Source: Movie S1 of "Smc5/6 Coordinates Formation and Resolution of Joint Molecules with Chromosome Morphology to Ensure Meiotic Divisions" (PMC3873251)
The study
The authors deplete Smc5 or Nse4, two subunits of the Smc5/6 protein complex, only during meiosis in budding yeast (SK1 strains), and examine recombination, cohesin and the nuclear divisions.

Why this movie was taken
It is the wild-type reference (strain Y3606, no depletion) for similar movies of the depleted strains. Magenta is H2B-mCherry, a histone marking DNA; green is Tub1-GFP, tubulin marking the spindle. The frames have a white background, so stronger colour means more signal. Single panel. Cells spent 6-8 h in sporulation medium, then were imaged at 30°C in a microfluidic chamber; 6-7 planes 1 µm apart, deconvolved and shown as maximum projections. The methods give one image every 5 min for 90 min, then every 20 min for 80 min, then every 45 min for 90 min; which of these time points are in this file is not stated. No clock or scale bar is visible in the frames supplied.

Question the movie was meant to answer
How do the DNA and the spindle change in shape, number and position over time in a wild-type cell going through meiosis?

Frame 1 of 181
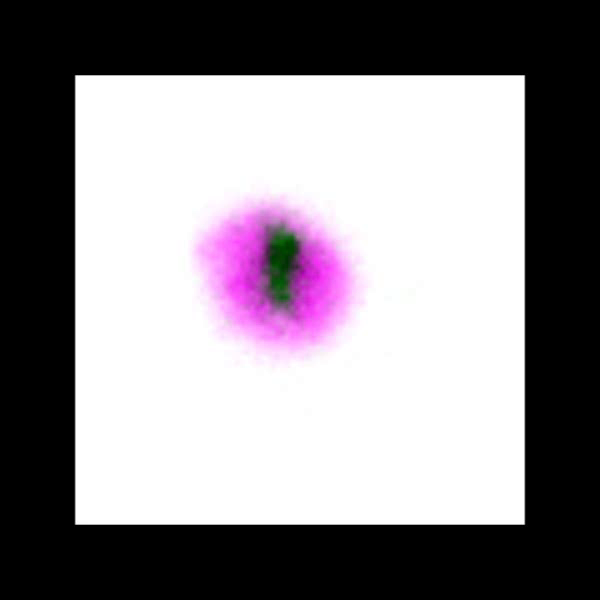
This diploid budding yeast cell is probably in prometaphase or metaphase I: it has built a short spindle but has not yet separated its chromosomes. Tub1-GFP forms one compact bar lying across a single, rounded H2B-mCherry mass, which extends well beyond the bar on both sides, so the genome is still undivided. The bar is heavier at one end, perhaps because the spindle is tilted or its microtubules are unevenly distributed; a projection cannot tell these apart.

In yeast, the nuclear envelope stays intact through meiosis, and spindle pole bodies embedded in it nucleate the microtubules inside the nucleus. After one round of replication, recombination joins homologs through crossovers, and cohesin along the arms holds those links under spindle tension. At anaphase I, separase cleaves arm cohesin and homologs part; centromeric cohesin, protected by shugoshin, keeps sisters together until two spindles separate them in meiosis II, giving four genomes to package into spores.

Smc5/6 helps resolve recombination intermediates, and joint DNA molecules or cohesin that persist could tether chromosomes while the spindle pulls. This wild-type cell shows how DNA and spindle normally move together, the standard against which Smc5- or Nse4-depleted cells can be judged.

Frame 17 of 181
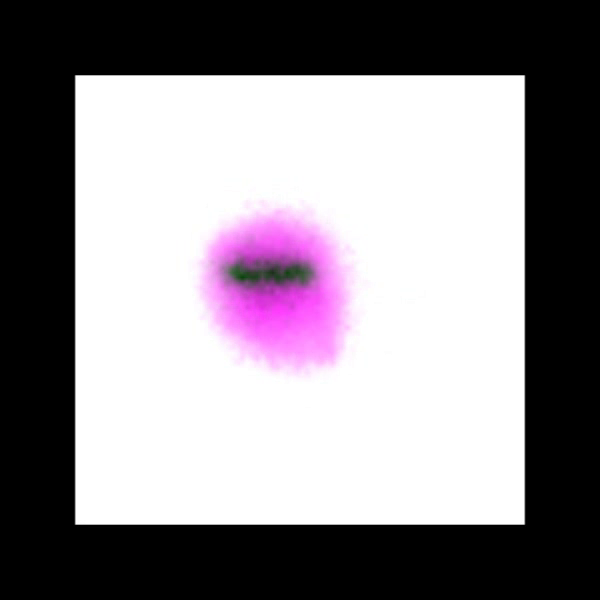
The cell still holds metaphase I (or late prometaphase): its spindle has swung about a quarter turn without lengthening appreciably, and H2B-mCherry still marks one undivided genome. A nearly constant length suggests that outward forces from motors sliding antiparallel microtubules are balanced by linked homologs and their kinetochore microtubules, with arm cohesin probably not yet cleaved.

The turn could come from cytoplasmic microtubules and motors pulling on the spindle poles, from rotation of the whole nucleus, or from the cell rolling in the chamber. No cytoplasmic microtubules are visible to decide between these. Meiotic yeast have no bud to aim at, so this angle need not predict the final division axis.

Tub1-GFP now forms a slimmer, more even bar, so the earlier heavy end was not a lasting feature; a change in tilt or microtubule rearrangement could explain it. The spindle lies off-centre in the DNA, with much of the chromatin bulging to one side, so the chromosomes are not drawn into a tight plate.

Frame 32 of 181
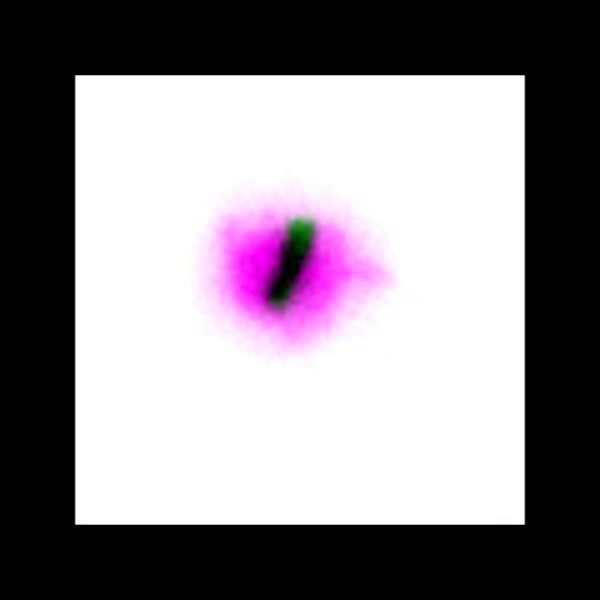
The cell is still holding metaphase I: its spindle has swung again, by roughly 70°, at almost the same length, and H2B-mCherry remains a single mass. The repeated turning without elongation supports a spindle that pivots while linked homologs resist its outward force, although rolling of the nucleus or cell remains possible.

The chromatin is now densest in a broad zone centred on the spindle and reaching about equally far to both sides, so the earlier one-sided bulge was not lasting. Chromosomes may be gathering around the spindle as kinetochores attach and homolog pairs come under tension, but a different viewing angle could give the same picture, and H2B-mCherry is shown near full strength here, so the darker core does not by itself show tighter packing. One spindle end reaches into sparser chromatin, as expected if its pole sits in the nuclear envelope.

Tub1-GFP forms a denser, smoother bar, perhaps because microtubules have bundled more tightly, though focus or display could contribute. A faint H2B-mCherry point projects to one side, away from the spindle axis, so it is probably a chromatin or nuclear bulge, not segregating DNA.

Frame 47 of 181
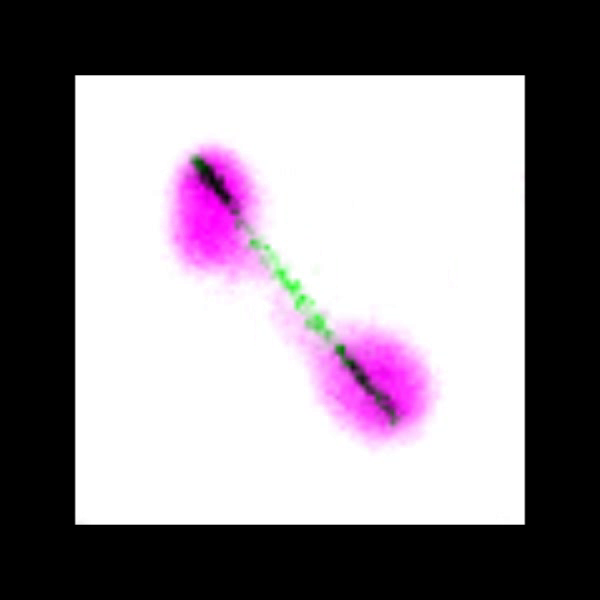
The cell has entered anaphase I and is probably late in it: one spindle, about three and a half times longer than before, now spans two separate H2B-mCherry masses of similar size. The balance that held metaphase has broken, probably because separase cleaved arm cohesin and freed homologs to part. Sliding of antiparallel microtubules, with growth at their plus ends, probably drove the elongation.

The spindle ends lie near the outer edges of the masses, with chromatin trailing inward, as expected when kinetochores lead near the poles and arms follow. Tub1-GFP thins to a patchy strand between them, consistent with few microtubules crossing the midzone; the darker ends partly reflect marker overlap, so they do not measure tubulin density.

Faint H2B-mCherry beside the midzone could be trailing arms or free histone in a stretched, still-continuous nucleus. The axis has turned again, so metaphase orientation did not set the final division line.

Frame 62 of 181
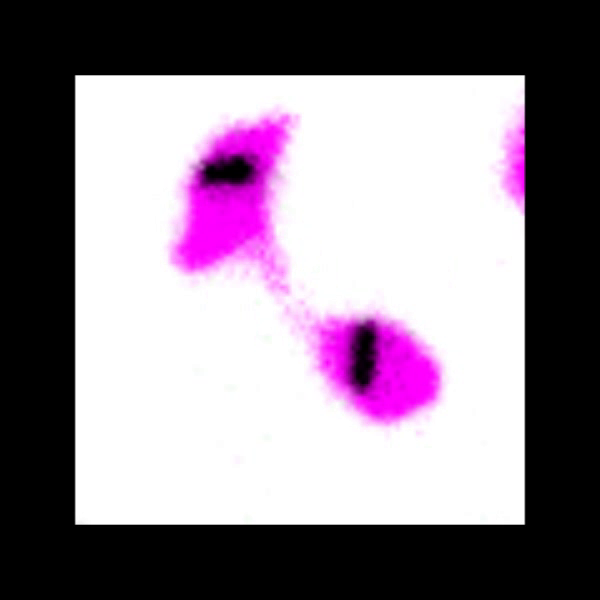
The cell has left meiosis I and is now in prometaphase or metaphase II: the anaphase I spindle is gone, and each H2B-mCherry mass holds its own short Tub1-GFP bar. Disassembly and rebuilding fell between these frames. In yeast, each spindle pole body duplicates between the divisions without another S phase, giving four poles for two spindles. Both bars are shorter than the metaphase I spindle, and neither mass has split, so centromeric cohesin probably still joins sister chromatids against the spindle's pull.

The two spindles lie nearly perpendicular to each other, one turned about 40° and the other about 60° from the old axis, so each daughter genome appears to orient its division independently.

A faint H2B-mCherry strand still links the masses although no microtubules cross the gap. It is probably free histone or sparse chromatin in the neck of a still-continuous nucleus. H2B-mCherry is shown much more strongly here, with the masses saturated, which makes so weak a strand easier to see and hides detail inside each genome. Because this is wild type, such a faint link alone would not show failed segregation in depleted cells.

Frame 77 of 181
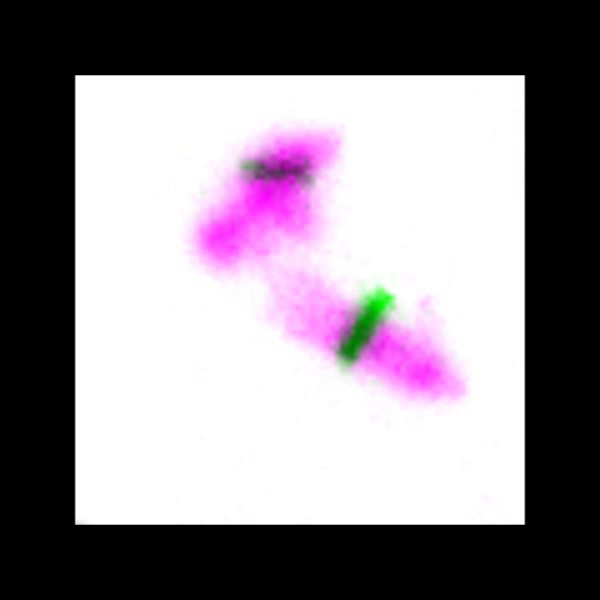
The cell is still in metaphase II, and its two spindles have grown a little: each Tub1-GFP bar is roughly a fifth longer and somewhat thinner, yet still shorter than the metaphase I spindle. Neither H2B-mCherry mass has split along its spindle axis, so centromeric cohesin probably still holds sister chromatids while the bipolar spindles mature. Tilt could add to the apparent growth, but both spindles changed the same way. One spindle has turned about 30° while the other shifted by little more than 10°, so each pivots on its own and they are no longer nearly perpendicular.

The two spindles have moved roughly a fifth closer together, and the narrow H2B-mCherry neck has become a broad, faint zone. The stretched nucleus is probably relaxing now that no anaphase I spindle props it open, although tilting of the cell could also shorten the gap. This broadening favours shared nucleoplasm or loose chromatin over a taut DNA bridge.

Chromatin reaches far to the sides of both spindles, including a dense lobe well away from one, so these lobes are not separating sisters. H2B-mCherry looks weaker mainly because the previous frame was shown at saturating strength, so the change does not show histone loss.

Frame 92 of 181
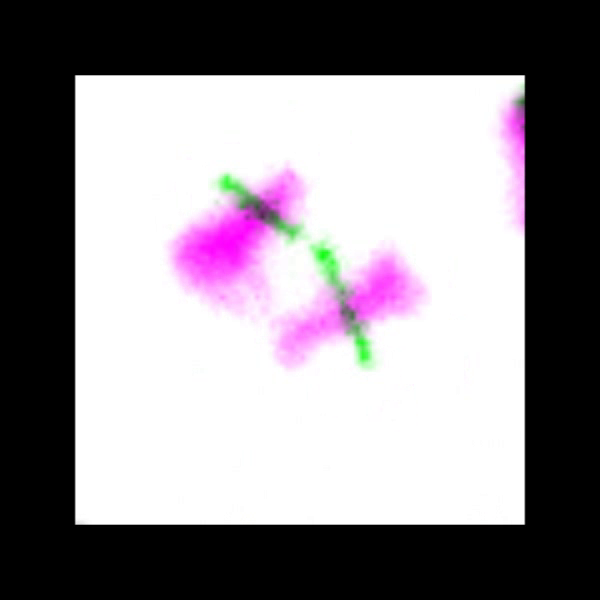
The cell is probably starting anaphase II, or is just about to: both spindles have lengthened further and thinned, one by about a third and the other by nearly half, as expected if antiparallel microtubules slide apart. Separase may be cutting centromeric cohesin now, but H2B-mCherry does not yet show sister separation. The chromatin still crosses the middle of each spindle, and its lobes lie beside the axis, so they are not segregated sister sets. The spindle ends reach beyond the dense chromatin, so the poles have probably moved apart ahead of the bulk DNA, pushing out sparse nuclear envelope. Sister centromeres could be separating unseen, since histone marks the bulk chromatin.

The spindles are also over a quarter closer and have swung until they lie almost end to end. Further relaxation of the nucleus could explain this. A neighbouring cell seen in early metaphase II, then out of view, is back at the edge, so cells or the field shift between exposures and rolling may contribute too. The broad H2B-mCherry zone between the genomes has largely gone, leaving no sign of a taut DNA bridge.

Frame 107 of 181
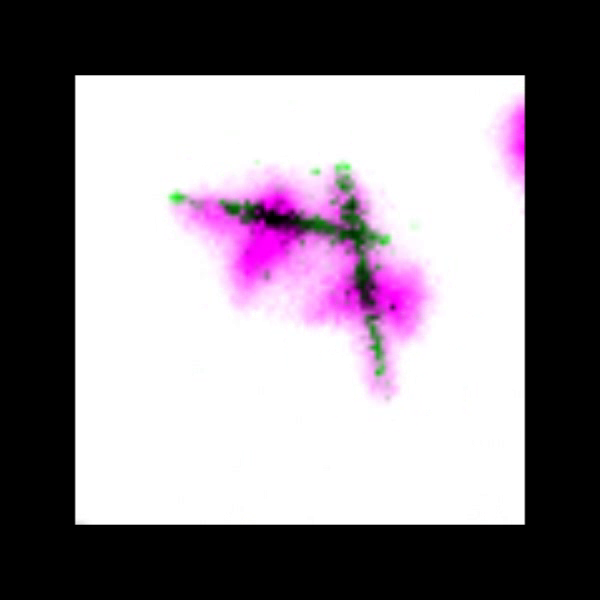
The cell is now clearly in anaphase II: both spindles have lengthened sharply, one to about 2.4 times and the other to about 1.7 times its previous length. This supports the earlier suspicion of onset. Separase has probably cut the centromeric cohesin protected through meiosis I, letting sliding and growing antiparallel microtubules drive the poles apart. Both spindles elongate together, as expected for one cytoplasm sharing one cell-cycle signal.

H2B-mCherry now extends thinly along the spindle arms toward the poles, so sisters are probably beginning to part, although the same signal could be free histone in nuclear envelope pushed outward. Most chromatin still sits near or beside the spindle middles, and four masses have not formed; poles lead and bulk DNA lags even in wild type.

The spindles cross in projection, probably at different depths, because two long spindles must fit in one cell. Faint H2B-mCherry again fills the space between genomes, so its earlier loss was probably not a lasting separation.

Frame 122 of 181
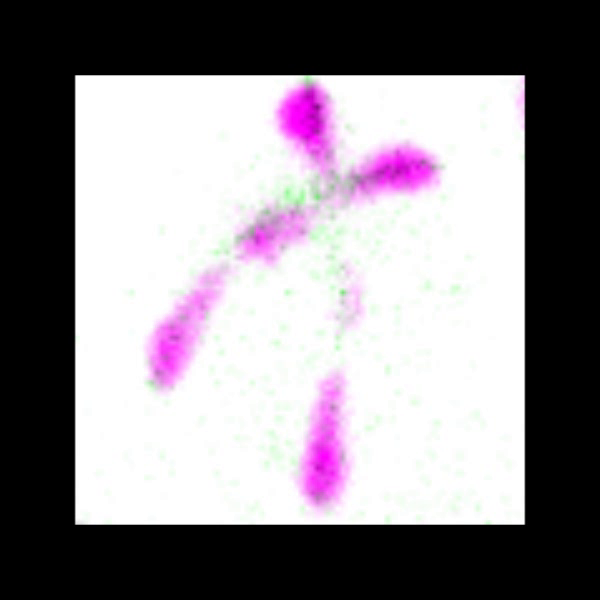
The cell is now in late anaphase II and has moved most of its sister chromatids apart. Four dense H2B-mCherry masses sit at the ends of two spindles that have reached nearly twice their previous length, so bulk chromatin that lagged beside the spindle middles has caught up with the poles. Faint Tub1-GFP at several outer tips, with chromatin tapering back toward the midzone, fits poles leading and chromosome arms trailing. One spindle path now curves, probably because it is long for the cell. The pairing of masses is inferred, because Tub1-GFP is patchy where the paths cross.

A weaker H2B-mCherry patch remains midway along the curved path, with a faint wisp on the other. These could be lagging arms or histone in a nucleus still continuous between its lobes; wild type therefore tolerates some midzone signal at this stage.

Tub1-GFP is much fainter, perhaps from spindle thinning or early disassembly, though the noisier background also suggests bleaching or rescaling.

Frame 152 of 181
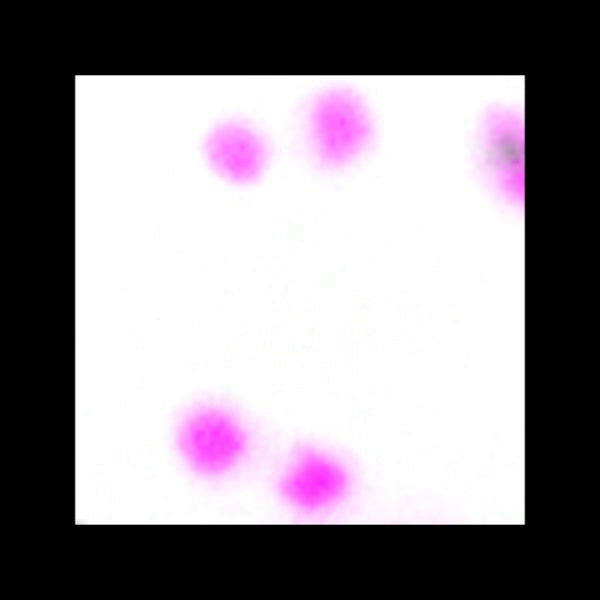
The cell has finished meiosis II: it has dismantled both spindles, and its four genomes have drawn in their tails and compacted into separate H2B-mCherry masses, round or slightly oval. Between late anaphase and now, Tub1-GFP fell below detection while one pair was already compact and both members of the other pair still had inward tails, so the last chromatin probably recoiled without a detectable spindle. A neighbouring cell now shows Tub1-GFP over its DNA, which favours real disassembly, as expected when Cdk activity falls at meiotic exit; no such comparison was in view when the tails remained, and bleaching or rescaling could hide faint remnants.

The midzone patch and wisp vanished with the spindles, so they did not mark lasting bridges. The lagging chromatin probably rejoined the masses, though free histone could have been lost. The stretched nucleus has probably divided.

The masses sit in two pairs at opposite ends of the cell, and each pair probably holds one product from each spindle. Prospore membranes normally enclose such nuclei about now, but are unlabelled here. The paler pair could reflect focus, not less DNA.

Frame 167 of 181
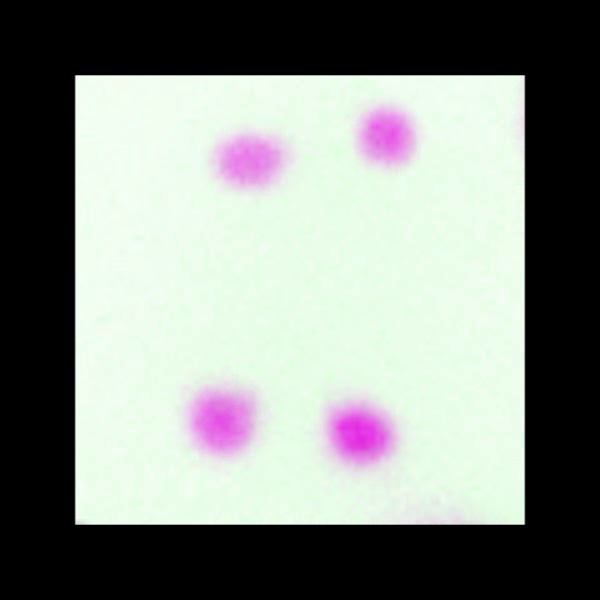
The cell has gone past meiosis II and is probably packaging its four genomes into spores. The four separate H2B-mCherry masses persist and have spread into a rectangle about twice as long as it is wide: the nuclei of each pair are a quarter to a third farther apart, while the pairs have moved about an eighth closer together. No spindle is visible to push them, so growing prospore membranes or spores may be spacing the nuclei. Rolling of the cell could also change the projected distances. The pairs were already drawing together before, but one pair had narrowed while the other widened, so spreading within pairs was not steady.

All four nuclei remain compact. One oval nucleus has rounded while another has become slightly oval, so these shapes probably reflect viewing angle or crowding more than trailing chromatin.

Tub1-GFP still forms no bar or strand, even though its raised background suggests a more sensitive display, which strengthens the case for spindle disassembly. The haze covers the whole field unevenly, so it does not show free tubulin rising.

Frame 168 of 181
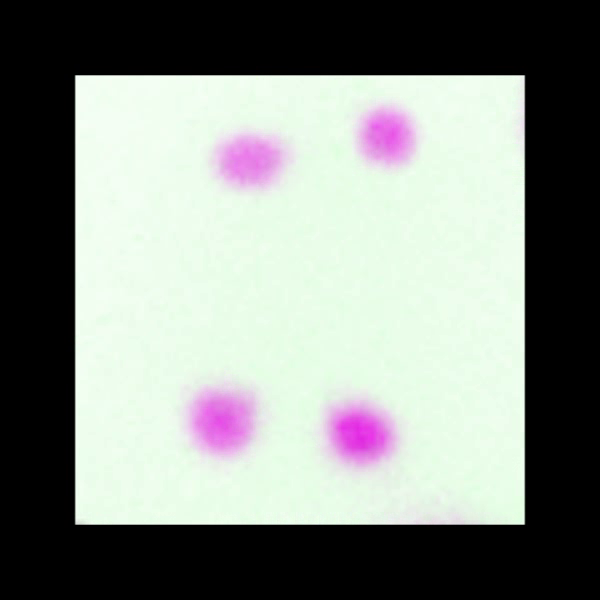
The cell shows no visible change: its four genomes remain separate, compact H2B-mCherry masses in the same places, and Tub1-GFP forms no spindle. Even the fine grain of the background matches the previous frame, so this is probably the same exposure shown again, with no new biological time sampled. The match therefore cannot show that the nuclei have stopped moving or that spore packaging has paused, and it adds no independent support for spindle disassembly.

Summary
A diploid yeast cell makes four genomes by replicating its DNA once and dividing twice, inside a nuclear envelope that stays largely intact. The file holds 12 exposures, each shown for about 15 frames. Nothing in it gives minutes, but at the shortest listed interval of 5 min the series would span at least 55 min. In frames 1-32 one short spindle turned within a single chromatin mass, as expected while arm cohesin holds crossover-linked homologs against spindle force. By frame 47 the spindle had lengthened about 3.5-fold and carried two masses apart, so separase had probably cut arm cohesin. By frame 62 the cell had replaced it with two short spindles. These grew by about a fifth by frame 77 without splitting their chromatin, so centromeric cohesin probably still held sisters. Both were longer again by frame 92 and clearly in anaphase II by frame 107. By frame 122 bulk chromatin had followed into four masses. By frame 137 no spindle was detectable, though two masses still had tails. By frame 152 all four were compact, and by frame 167 the nuclei of each pair stood farther apart, probably during spore packaging.

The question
The movie answers this clearly for number and shape, and partly for position and timing. DNA goes from one mass (frames 1-32) to two (47-77) to four (122 onward). The spindle goes from one short bar to one long, thin spindle (47), then two short bars (62-77), two longer bars (92), two long crossing spindles (107-122) and none detectable (137 onward). Spindles change angle before each anaphase, and in meiosis II bulk DNA separates after the poles (92-122). The final nuclei form two pairs, each probably with one product from each spindle, arranged by the end as a rectangle about twice as long as wide. As a reference it contrasts with companion movies of two depleted cells (smc5, Movie S2; smc5, Movie S3, or nse4, Movie S4), where spindles lengthen in meiosis I but DNA stays in one mass; those opened here were S2 and S4. Other yeast work also finds that losing Smc6 leaves spindles forming on time while 92-99% of cells fail to segregate chromatin (PMC3873250). This is one cell in projection, with display strength changing between exposures, so normal durations, true angles and signal amounts remain open.

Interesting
1. Anaphase II spindles outran their chromatin: in frame 92 chromatin lay crosswise while spindle ends stood clear of it. Sister centromeres may part early while arms lag. I am fairly sure of the lag, less of its cause. Test with a kinetochore marker, arrays on centromeres and arm ends, and a nuclear envelope marker.

2. An H2B-mCherry patch sat midway along one anaphase II spindle (122) and was gone in the next exposure (137). Lagging arms that rejoined fit best. In other yeast work, nuclear material left outside the gametes is destroyed only at vacuolar lysis, hours after the divisions, and includes histone mainly in aged cells (PMC6711709), so discard is less likely unless the patch simply left focus. Test with rDNA and nucleoporin markers, faster imaging, and comparison with Smc5- or Nse4-depleted cells.

3. Nuclei within each pair moved apart after Tub1-GFP spindles had vanished (152-167), while the two pairs drew together from 137 onward. Growing prospore membranes might space them, but one pair had narrowed between 137 and 152 and the cell could have rolled, so confidence is low. Test with a prospore membrane marker, 3D tracking and a mutant that cannot build these membranes.

